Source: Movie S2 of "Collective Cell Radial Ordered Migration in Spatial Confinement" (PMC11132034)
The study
The authors confine NIH3T3 mouse fibroblasts to adhesive micropatterns of different sizes and shapes, film them for about 60 h, and ask how spatial restriction affects the movement and arrangement of single cells and of the whole group. They compare the films with a mechanical model.

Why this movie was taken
It belongs to the comparison of circle sizes (400, 600, 800 and 1200 µm in diameter); this is the 1200 µm circle. The circle is coated with fibronectin, and the surrounding area is passivated with PLL-PEG (200 µg/mL), which cells do not adhere to, so the confinement is persistent. Cells were treated with mitomycin to block proliferation. Single panel: grey is the transmitted-light (bright-field/DIC) image; blue is Hoechst 33342, marking nuclei. The printed clock (h:min:s) runs from 00:00:00 to 59:50:00, about 10 min per frame. No scale bar; the circle is about 625 pixels wide, so roughly 1.9 µm per pixel.

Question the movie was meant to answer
How, if at all, do the positions and density of cells across a circle of this size change over about 60 h?

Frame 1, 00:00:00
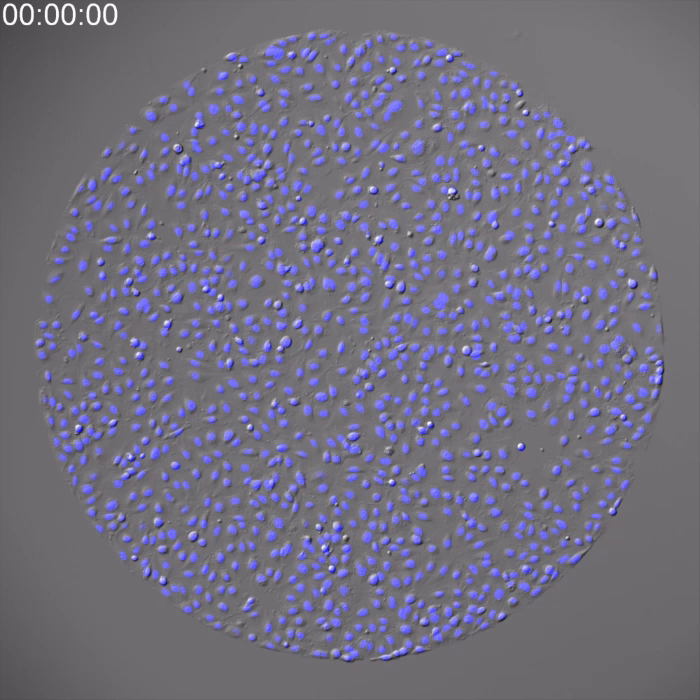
NIH3T3 fibroblasts are held here on a fibronectin disc, which their integrins grip through focal adhesions. The PLL-PEG around it offers no such anchorage, so a cell reaching the rim must stop, turn or slide along it. Fibroblasts normally crawl by pushing out actin-rich lamellipodia and contracting the rear with myosin. They also pull on the substrate and their neighbours, and when crowded they tend to elongate and align. Mitomycin crosslinks DNA and blocks division, so later changes in local density should come mainly from migration, or from cells dying or detaching. The experiment asks whether a boundary felt directly only by the outermost cells can reorganise a population many cell lengths across.

At the start the cells have already attached and filled the disc out to a sharp rim, with roughly a thousand Hoechst-labelled nuclei. Coverage is near-complete but patchy: small clusters alternate with sparser gaps, probably left by random seeding, and I see no clear centre-to-edge gradient. Interior nuclei are mostly oval and point in varied directions, so there is little long-range alignment, although some cells at the rim already lie along it. Scattered round, refractile cells are poorly spread; they could be late attachers, dying cells or a few still in mitosis, which one frame cannot separate.

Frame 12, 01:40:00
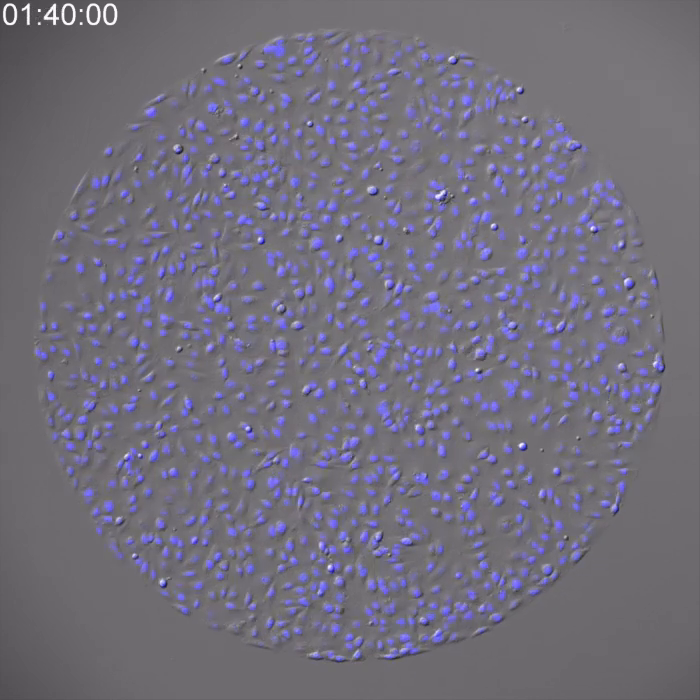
The fibroblasts are polarising and crawling, but each one's movement is still local. Over 100 minutes the nuclei shuffle among their neighbours without a shared direction, and more cell bodies become spindle-shaped, as expected when Rac-driven protrusion wins at one end and myosin contraction retracts the other. Clusters and gaps partly rearrange, yet nuclei still reach the rim and no centre-to-edge gradient has formed, so confinement has not visibly reorganised the population.

Many of the round, refractile cells seen at the start have disappeared, most simply because late attachers flattened, although some may have detached. A few stay round in nearly the same place throughout, longer than a normal mitosis usually lasts, so these are more likely dying, arrested or weakly attached. One ragged, granular cell in the interior resembles apoptotic blebbing. Hoechst looks fainter and softer, probably from bleaching or a focus shift, so fewer distinct nuclei need not mean cell loss.

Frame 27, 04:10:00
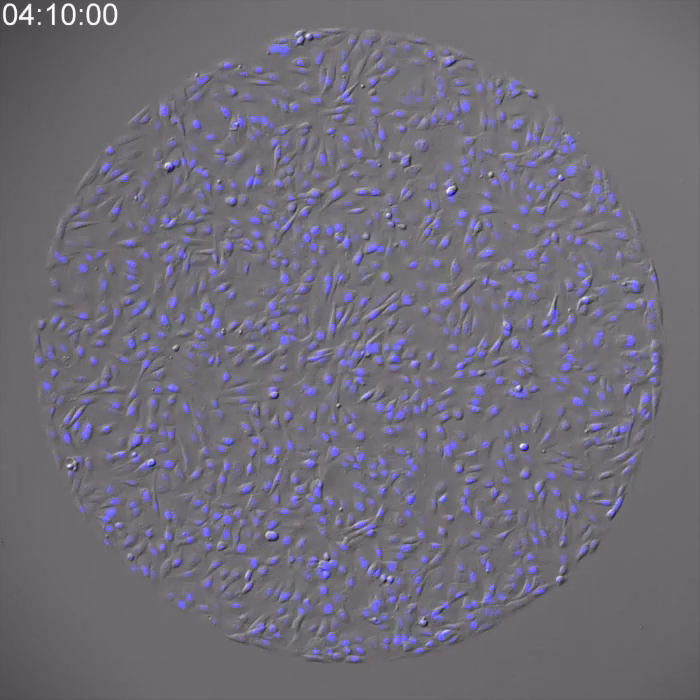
The fibroblasts have moved from individual polarisation to local alignment. Over these 2.5 hours many more become long spindles, and side-by-side bundles emerge gradually, most clearly an oblique one near the centre and another just inside the upper rim. Neighbouring bundles point in different directions, so this order spans only a few cells. It probably arises because elongated cells that collide turn or slide until they lie parallel, as fibroblasts do in other crowded cultures. Bundles form deep inside as well as near the edge, so the boundary is not needed to start alignment.

Density still shows no clear centre-to-edge gradient: cells reach most of the rim, and small gaps persist between groups. Many visible cell bodies have only faint Hoechst signal, so bright nuclei now undercount cells.

One round, refractile cell in the lower right interior has stayed put throughout, supporting arrest, death or weak attachment over late spreading.

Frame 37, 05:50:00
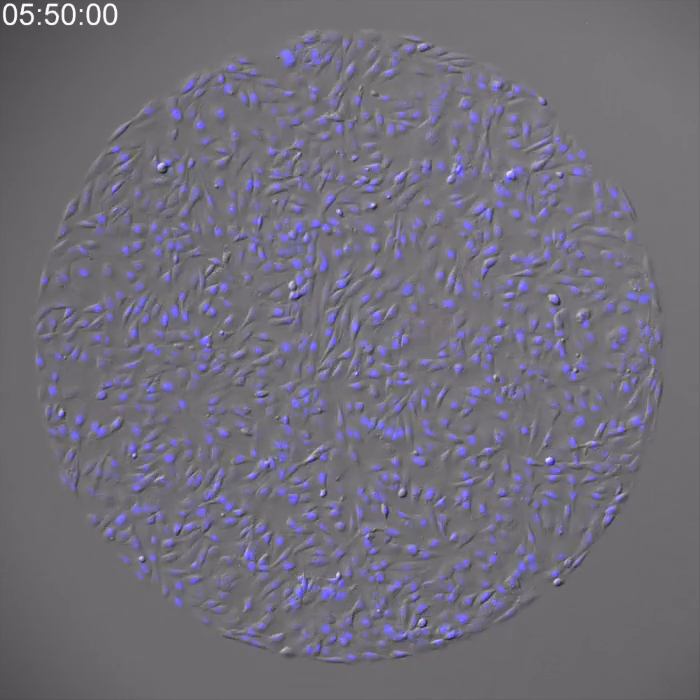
The fibroblasts are extending their local order: near the centre, the oblique group has become a longer, steeper stream of slender parallel cells. Neighbouring groups still point across one another, so alignment is spreading by contact rather than across the whole disc. More rim cells lie along the edge, notably at the upper left and right, probably because protrusions fail on PLL-PEG and survive only along the fibronectin. Nuclei remain patchy, with no clear centre-to-edge gradient.

Some cells apparently still divide. In the lower central interior, one becomes round and refractile, stays so for at least ten minutes, appears as a joined pair by 05:00, then gives way to spreading cells; another nearer the centre follows a similar course. This timing fits mitosis better than death, perhaps in cells past DNA replication when treated. So my attribution of density changes mainly to migration or loss needs qualifying: mitomycin's block looks incomplete, at least this early.

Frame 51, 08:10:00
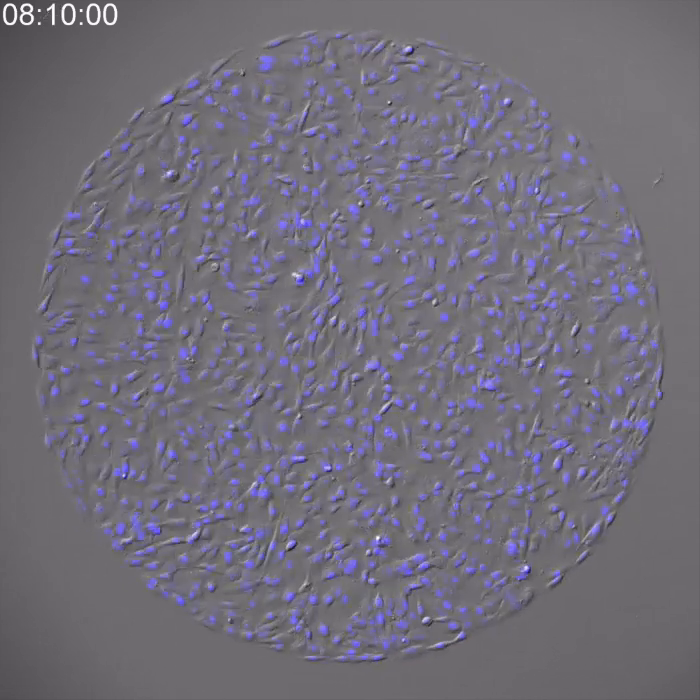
The fibroblasts are still remodelling their order, and alignment inside the disc proves temporary. The central stream remains recognisable until about 07:50, but by 08:10 many of its cells look shorter and less parallel. Below and to its left, another spindle bundle assembles from about 06:40, then becomes narrower. With neighbours pointing in competing directions, motile cells probably keep turning, shortening or leaving a bundle, so contact aligns them without locking them in place. This qualifies my earlier reading that alignment was simply spreading.

Rim cells hold their orientation better, lying along the upper-left and lower-right edges throughout. PLL-PEG probably imposes a constant directional cue there, whereas interior cells have only one another. This order reaches only a few cells inward.

One lower-left interior cell stays round for about 70 minutes before disappearing from view; without visible daughters, delayed mitosis and detachment remain possible. Nuclei remain patchy, with no clear centre-to-edge density gradient.

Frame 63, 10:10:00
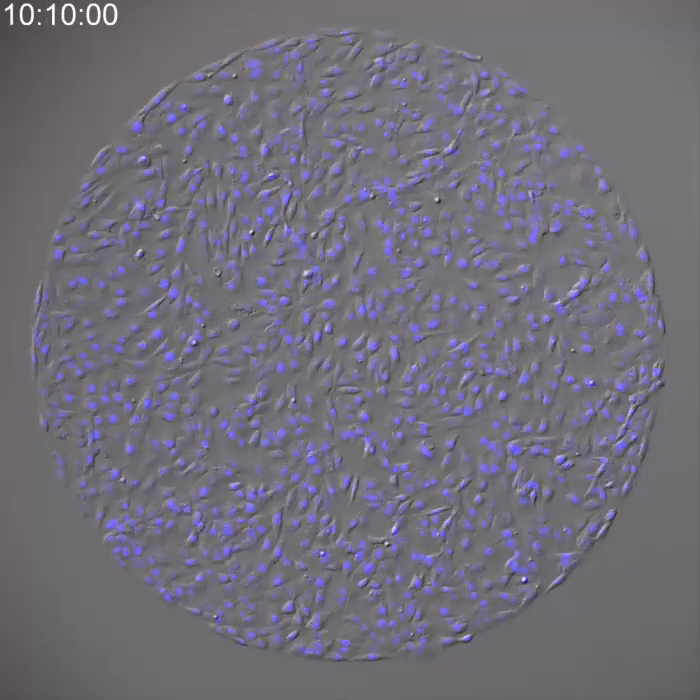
The fibroblasts keep trading neighbours, so interior order is being rebuilt in new places rather than growing. The lower-left spindle bundle loosens within about 40 minutes, and the remains of the central stream break into shorter, less parallel groups. Meanwhile steep spindles gather in the upper-left interior, and by 10:10 a slender oblique chain of cells reaches inward from the upper right. Cells probably align where they meet, then lose that order as each crawls on.

Along the upper-left rim, by contrast, cells now form a longer, more continuous strand, supporting the edge as a steadier cue than neighbours. Nuclei remain patchy, without a clear centre-to-edge gradient.

A large round, Hoechst-positive cell in the upper-left interior drifts several tens of micrometres toward the rim over two hours without spreading. It is probably loosely attached and carried by its neighbours. A granular streak appears left of centre by about 09:30 and persists, possibly a fragmenting cell, so some loss may accompany migration.

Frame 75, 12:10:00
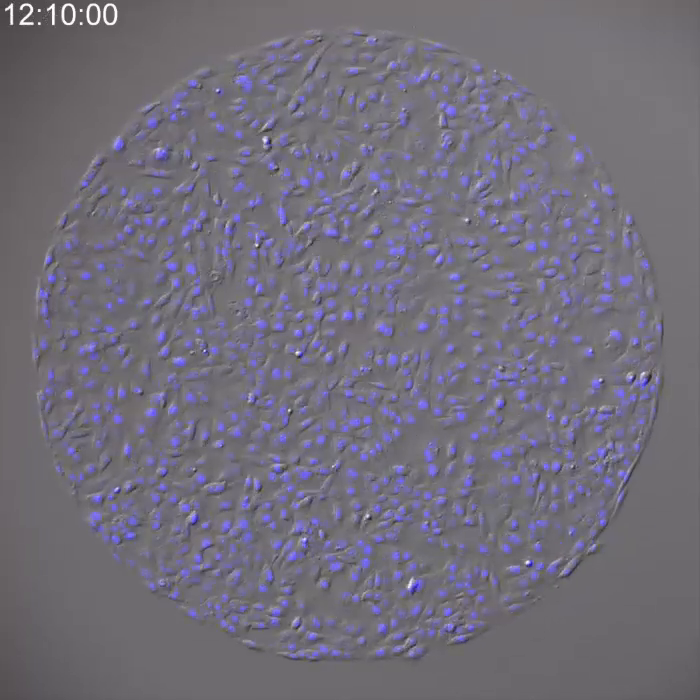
The fibroblasts keep exchanging neighbours, and most interior alignment remains short-lived. The oblique chain at the upper right breaks up, and near the centre spindle groups form around 10:30 and again near 11:30, each giving way to shorter, less parallel cells within about 40 minutes. The steep upper-left group is an exception, still recognisable but shifted inward.

Rim strands also turn over: the upper-left one breaks into shorter pieces, while a long, smooth strand forms along the lower-right edge. This qualifies my view of the rim as simply more stable: the edge cue is permanent, but the cells following it probably come and go.

In the upper left, a cell rounds up by 10:30 and a close pair lies there by 11:10, consistent with another division escaping mitomycin, although fragmentation is possible. Two adjacent cells at the right rim are rounded from about 11:30; division or weak adhesion could explain them. Density still shows no clear centre-to-edge gradient, so local turning has not become net crowding or depletion.

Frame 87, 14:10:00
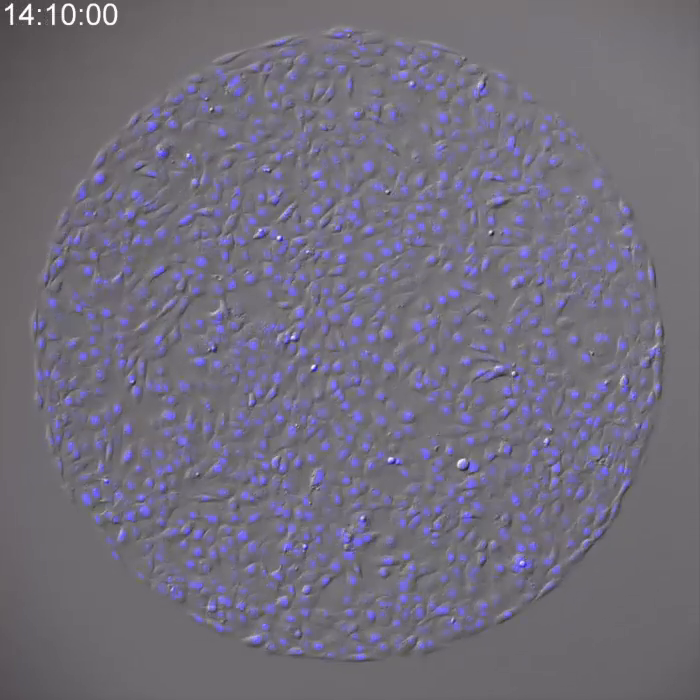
The fibroblasts keep rebuilding interior order. The steep upper-left group loses its shape, and from about 13:10 oblique spindles gather farther left. By 14:10 they form a curved bundle that has lasted about an hour, longer than the recent central groups, though neighbouring cells still point across it.

Spindle cells still line much of the rim, now in a long strand at the upper left, while the smooth lower-right strand looks more like a row of separate cells, supporting turnover along a fixed edge cue.

In the lower-left interior, a cell is round at 12:30, seems to split by 12:50 and flattens among neighbours by 13:10, probably another division escaping mitomycin. The two right-rim cells also lose their rounded form within about an hour, arguing against permanent arrest. Another cell, left of centre, rounds up around 13:30–13:50 and gives way to a granular cluster, so blebbing death or division is possible. A small refractile, Hoechst-positive cell nearby never spreads and is probably dying or dead. Density still shows no clear centre-to-edge gradient.

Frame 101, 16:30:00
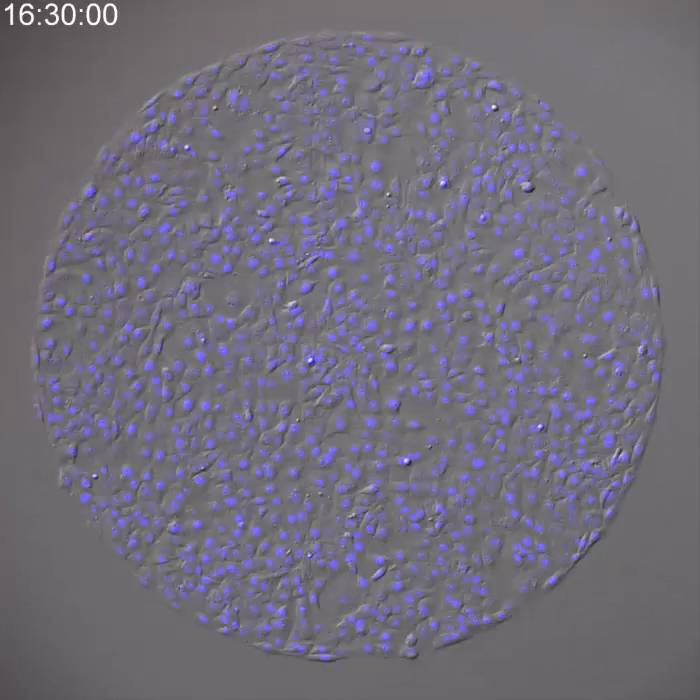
The fibroblasts keep rebuilding their interior order, though one region is repeatedly favoured. The curved left-hand bundle loosens by about 15:00, yet slender, steep cells line up there again, and by 16:30 they form a broken, bent chain. Perhaps the remaining neighbours bias incoming cells, but chance encounters could do the same. Nuclei also move into the sparse patch beside the former bundle, so crawling cells fill local gaps.

Near the centre, a cell is round at 15:20, a joined pair at 15:40 and flattening by 16:10, a clear division sequence and further evidence that mitomycin's block is incomplete. By contrast, the small refractile, Hoechst-positive cell nearby never spreads, supporting death or arrest, while the granular cluster to its left becomes less distinct, as if debris were dispersing or being engulfed.

Rim alignment persists in pieces, but the upper-right margin becomes slightly indented near a rounded cell, suggesting local loss of spreading. Density still shows no clear centre-to-edge gradient.

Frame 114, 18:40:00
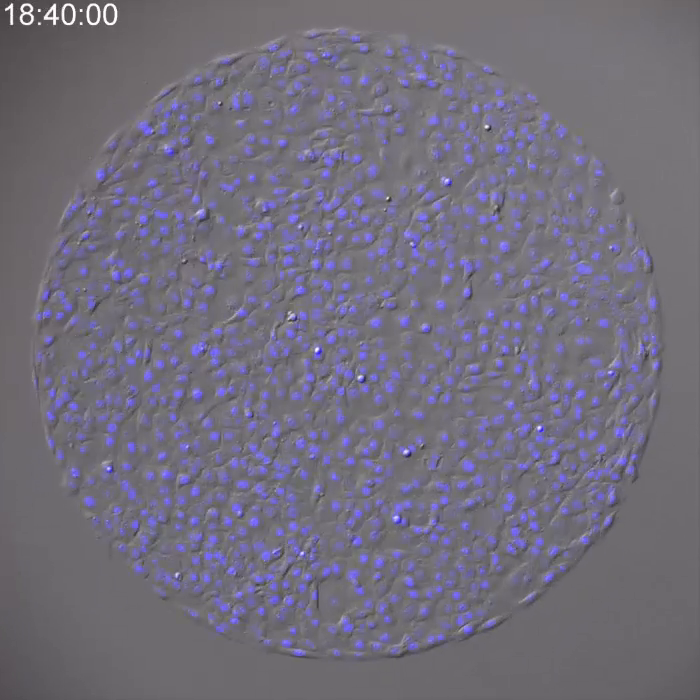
The fibroblasts dissolve the bent left-hand chain, which shortens by 17:10 and leaves scattered cells pointing different ways by 18:40. No comparable bundle replaces it, weakening my suggestion that this region is favoured; chance encounters may be enough. At the rim, spindle cells form a smoother lower-right strand, and the bulge at the lower edge flattens, probably as cells respread along the fibronectin.

The rim is also beginning to thin. Cells still cover it, but the outermost 30 µm now holds about a quarter fewer nuclei per area than the interior, where density is unchanged. Edge cells drift inward by only 1–2 µm per hour on average, far slower than they crawl, so a weak bias in otherwise random movement is probably enough.

Some cells still seem to divide. A refractile cell in the upper-right interior becomes a pair by 16:50 and is no longer distinct by 17:10. Near the centre, another is round at 16:50, clustered at 17:10 and spreading by 17:30, consistent with division. Beside the long-lived compact cell near the centre, a second small, refractile, Hoechst-positive cell appears by 18:20, and a rounded neighbour turns granular by 18:40; both are probably dying.

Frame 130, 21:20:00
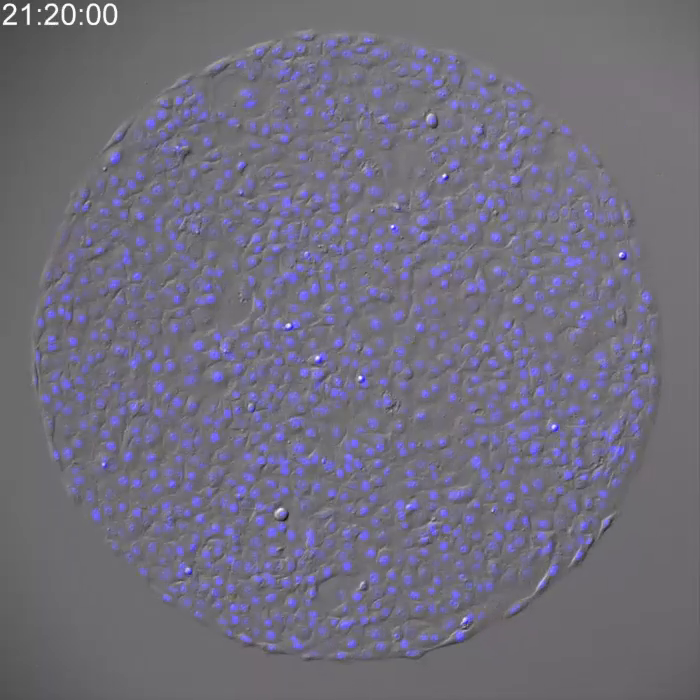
The fibroblasts enter a slower, less ordered phase: interior spindles shorten and no long bundle replaces them, leaving mostly compact cells with varied orientations. A typical nucleus now moves 8–9 µm in an hour, against about 14 µm between 06:00 and 09:00. Interior density has barely changed, so weaker polarised crawling explains this better than crowding. Confined rat embryonic fibroblasts also turn from spindles to compact cells as motility falls (PMC8478414).

The rim keeps thinning: nuclei in its outermost 30 µm are now about two-thirds as dense as in the interior. At the lower right, a stretched strand borders a sparse patch just inside it, perhaps because edge cells pull along their line while others move inward.

Death is clearer. The granular cell left of centre becomes elongated and bent by 19:30, then shrinks to a small refractile body with intense Hoechst signal by 20:50, as expected when chromatin condenses during apoptosis. Its two long-lived compact neighbours still do not spread. A granular cluster to their right appears by 20:00 and tightens by 21:20, probably another dying cell.

Right of centre, adjacent raised cells at 19:10 separate and flatten by 20:00, consistent with division. Two large round cells seen at 21:20 could be entering mitosis or detaching.

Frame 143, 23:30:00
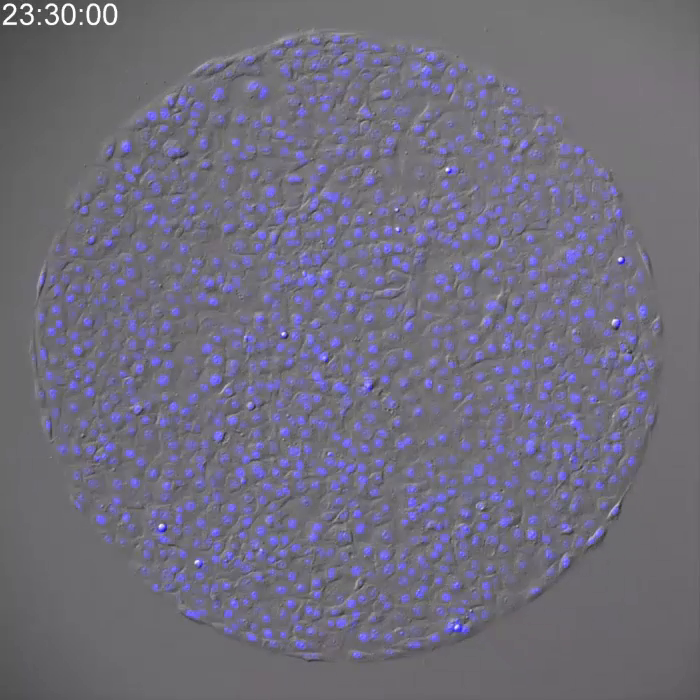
The fibroblasts still repair local gaps, but the layer is no longer even from centre to edge. They crawl into the sparse pocket left of centre, whose curved border is still visible at 22:30 but is largely lost by 23:30. A few slender cells reappear around the centre, but none gather into a lasting bundle. Spindle cells still line the lower-right rim, where the adjoining sparse patch is only partly filled. Nuclei in the outermost 30 µm remain only about two-thirds as dense as inside, so refilling works in the interior while the rim goes on thinning.

Both large round cells from 21:20 lose that form by 22:00. The lower one becomes lobed at 21:40 and then flattens irregularly, so blebbing during division or death is possible; no clear daughters settle it.

Near the centre, one long-lived compact body enlarges into a cluster by 23:10 and loses its refractile glint by 23:30. Engulfment by a neighbour or breakdown could explain this; recovery seems less likely. A new compact, Hoechst-bright cell persists at the lower left from 21:40, probably dying.

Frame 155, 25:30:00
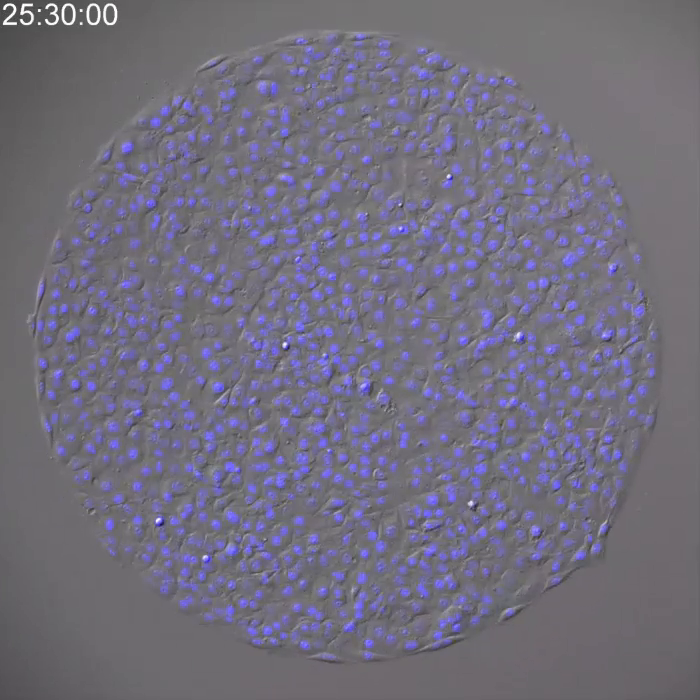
The fibroblasts at the lower-right rim are pushing past the fibronectin. From about 24:30 part of their edge strand moves outward, and by 25:30 a pointed tip projects 35–40 µm over the PLL-PEG, with the margin beside it drawn into shallow curves that stay on or just outside the original circle. The cells probably found or made a small adhesive spot there, through weak passivation or matrix they laid down themselves. Curves strung between a few strong adhesions are what actomyosin tension along the edge would produce.

Elsewhere the opposite bias continues: nuclei in the outermost 30 µm are now about half as dense as in the interior, although cell bodies still cover the rim. The cells left there therefore spread over more area each.

In the upper interior, a raised cell seen at 23:50 looks paired at 24:30 and is no longer distinct by 24:50, consistent with division. A rounded cell at the upper-right rim leaves only granular traces by 24:50, so death or detachment is more likely there. New refractile, irregular cells right of centre and at lower right could be dying or rounding for division. The granular cluster near the centre persists, suggesting slow clearance.

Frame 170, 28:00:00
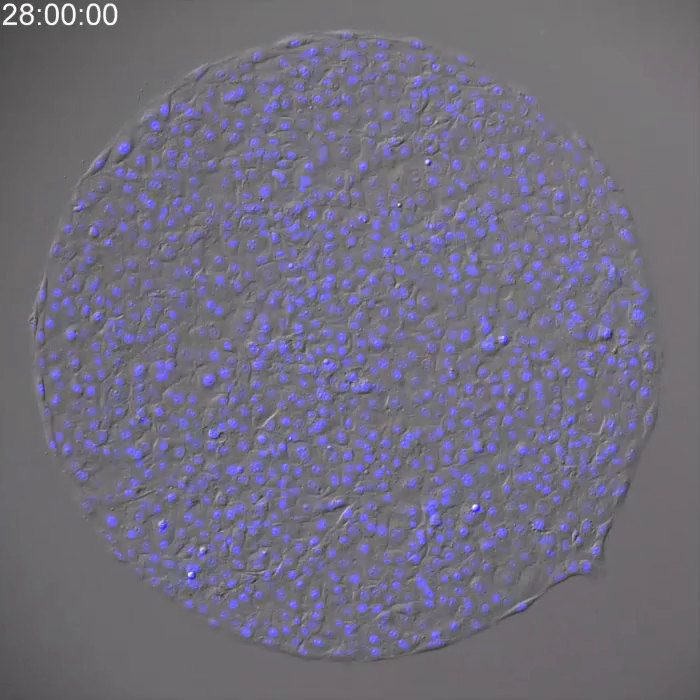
The fibroblasts hold their overhang at the lower-right rim. The pointed tip stays about 40 µm beyond the fibronectin circle through 28:00, with the margin drawn into a shallow curve beside it, as expected where contractile strands pull on a few strong adhesions. It stays a single local exception to the PLL-PEG barrier.

Around the rest of the disc, nuclei in the outermost 30 µm remain about half as dense as in the interior, which is slightly denser than at 10 hours. Some cells have therefore probably shifted inward, since edge losses alone would not raise interior density.

Some dying cells now seem to be cleared. The compact refractile cell left of centre persists to 27:10, then fades by 27:30, suggesting breakdown or engulfment, though detachment is possible. The cells right of centre and at lower right stay compact throughout without separating into clear daughters, which favours death over the division I had left open. Another compact, Hoechst-bright cell appears at lower left.

Larger cells also round up: one in the upper-right interior by 25:50 and one at lower left by 26:20. Each becomes smaller or irregular by 26:50 and is gone by 27:10, so division or blebbing death remains unresolved.

